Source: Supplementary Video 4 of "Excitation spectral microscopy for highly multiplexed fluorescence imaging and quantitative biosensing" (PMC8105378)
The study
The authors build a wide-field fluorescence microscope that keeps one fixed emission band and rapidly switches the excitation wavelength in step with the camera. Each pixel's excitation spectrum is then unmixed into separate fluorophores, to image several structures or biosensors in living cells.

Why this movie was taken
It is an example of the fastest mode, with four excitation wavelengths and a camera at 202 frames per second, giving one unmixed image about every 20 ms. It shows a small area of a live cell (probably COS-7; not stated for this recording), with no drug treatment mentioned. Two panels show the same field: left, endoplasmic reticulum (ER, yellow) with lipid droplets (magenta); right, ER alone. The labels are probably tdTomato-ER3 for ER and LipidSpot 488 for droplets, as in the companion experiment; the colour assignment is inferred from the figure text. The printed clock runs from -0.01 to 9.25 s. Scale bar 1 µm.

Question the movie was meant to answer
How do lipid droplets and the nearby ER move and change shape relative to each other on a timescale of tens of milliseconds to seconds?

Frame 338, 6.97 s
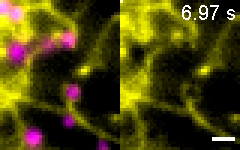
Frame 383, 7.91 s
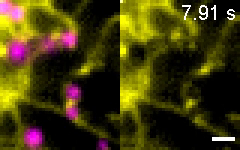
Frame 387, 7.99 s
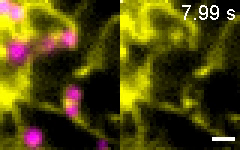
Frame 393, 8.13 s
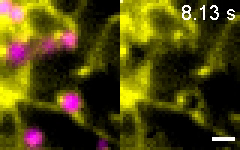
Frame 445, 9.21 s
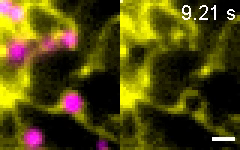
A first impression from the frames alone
ER condenses into a bright spot between two droplets as one leaves confinement and the two converge. Frames: the lower droplet jitters in place for more than 7 s, then covers about 0.3 µm in about 0.1 s along the stump. The continuous ER bend becomes a bright spot between the droplets, and the upper droplet later moves down toward it. Inference: a shortening or collapsing tubule attached to both droplets could pull them together, which would make the ER a mechanical actuator and not just a scaffold. The opposite order, a droplet moved by a motor or by chance that crumples the ER, is equally open because both start within a frame or two. The background does not explain this trigger.

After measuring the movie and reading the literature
ER bunches between two converging lipid droplets before fusion
In one event, already plotted by the authors, a fat droplet hops 0.26 µm toward its neighbour in about a tenth of a second while the ER strand between them bunches into a brighter knot, and the pictures do not show whether the ER pulls the droplet or the droplet pushes the ER aside.

The tests that would decide cause (raw exposures, a microtubule label, an ER perturbation, more events) cannot be run here; the one order test possible gave no lead. This is one droplet pair in one cell.

Two lipid droplets sit at either end of a short ER stump for more than seven seconds, then approach and fuse. As the lower droplet starts to move, the ER between them becomes a bright spot. Both parts are real. The lower droplet moves 0.264 µm in 0.12 s, beyond every earlier six-frame move (maximum 0.186 µm). It pauses, then steps again within its normal range. An unconnected droplet stays still and the clock is continuous through the first step. The upper droplet never exceeds its earlier jitter in a six-frame step, so the approach starts one-sided.

The ER spot brightens by 29% while the ER just below it loses 36%; their sum is unchanged (-0.5%) on the first plateau. None of 326 earlier windows matches either change, though the spot only narrowly passes (earlier maximum 28%). Later the sum of the two boxes rises 7% and the spot slides left, so the balance holds best for the whole junction.

Who moves whom is open. Spot brightening and the droplet's sideways movement both start around frames 366-370, the gap and the approach around 370-371. Frame 371 looked as if ER opened first, but similar values occur at frames 18, 32 and 44, and cross-correlation is no stronger than in baseline windows. Most of the dark gap is what the droplet's position alone predicts, which favours a droplet excluding ER. On the other side, a hole alone would not brighten the spot. I put coupling at 0.75, ER as cause at 0.35 and droplet first at 0.45, all inference.

The source paper already reports the event: an ER tubule 'first brought two lipid droplets closer in discrete, ~0.1 s steps'. Fig. 2i plots the same steps and Fig. 2h shows the bunched ER; the supplement adds only a caption. The 'ER as actuator' idea is therefore the authors' own.

In the one other movie that can test it, Video 3, a second pair rests 0.5 µm apart for three seconds and merges without approach or ER knot. Nearest outside work opened is PMC7173978, where ER retraction is proposed to distribute droplets at cell scale; PMC5457427 reports microtubule-dependent coalescence. What is left is a caution: the pulling claim is not supported by time order in this movie.

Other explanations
(1) The droplet moves first (motor, or chance escape) and pushes or excludes ER, about 0.45. For: ER is dark where droplets sit. A baseline regression of gap fraction on droplet position, extrapolated, accounts for most of the darkness after frame 371: residuals are mostly within about 2 SD for frames 372-383, then positive, i.e. less dark than predicted. The spot slides left and up as the droplets close (23.1,34.4 to 21.9,33.7 px). Against: gap fraction at comparable heights before was 0.45-0.46, versus 0.35-0.37 at frames 372-373, but the droplet was about 0.8 px further left then, so this comparison is confounded; spot brightness also rises, which a hole alone would not do. No microtubule label, so a motor is untested.
(2) A separate ER rearrangement or local cytoplasmic force moves both, about 0.15. For: near-coincident onsets. Against: unconnected droplet still.
(3) Only unmixing or occlusion makes the spot, about 0.05. For: the gap follows the droplet; spot rise barely beats the null. Against: loss below matched by gain above in frames 377-382.
(4) Drift or missing frames: excluded for step 1.

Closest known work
Nearest: PMC8105378 (source, opened): same event, same steps, same ER-pulls reading. Left as new: only the ER signal balance, the one-sidedness of step 1 and the finding that order is unresolved.
PMC7173978 (passages opened): proposes that ER elongation and retraction distribute ER-associated droplets; cell scale, no fast pair approach in the passages read.
PMC5457427 (passages opened): microtubule-dependent droplet coalescence; supports rival 1, no ER bunching in the passages read.
PMC4533013 (passages opened): review of droplet-ER links and Fsp27 fusion; no ER pulling in the passages read.
PMC9527339, PMC7184029: search results only, not opened.

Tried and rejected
ER-first from frame 371: rejected, since equal or lower gap fractions occur at frames 18, 32 and 44. Cross-correlation lead: none above baseline windows. Ramp fits disagree between measures. Detrended coupling of lower-droplet y with spot and gap before the event is weak, 0.17 and 0.07, although position explains 36-51% of gap-fraction variance by regression. Largest earlier droplet move (frame 220): gap fraction 0.478 before and 0.489 after, spot unchanged, so a 0.19 µm move away happened without ER bunching. First pixel grid of 2.5 px replaced by 3 px. Apparent repeat in Video 3 rejected after tracking. Title and abstract searches gave no independent report of ER bunching drawing droplets together.

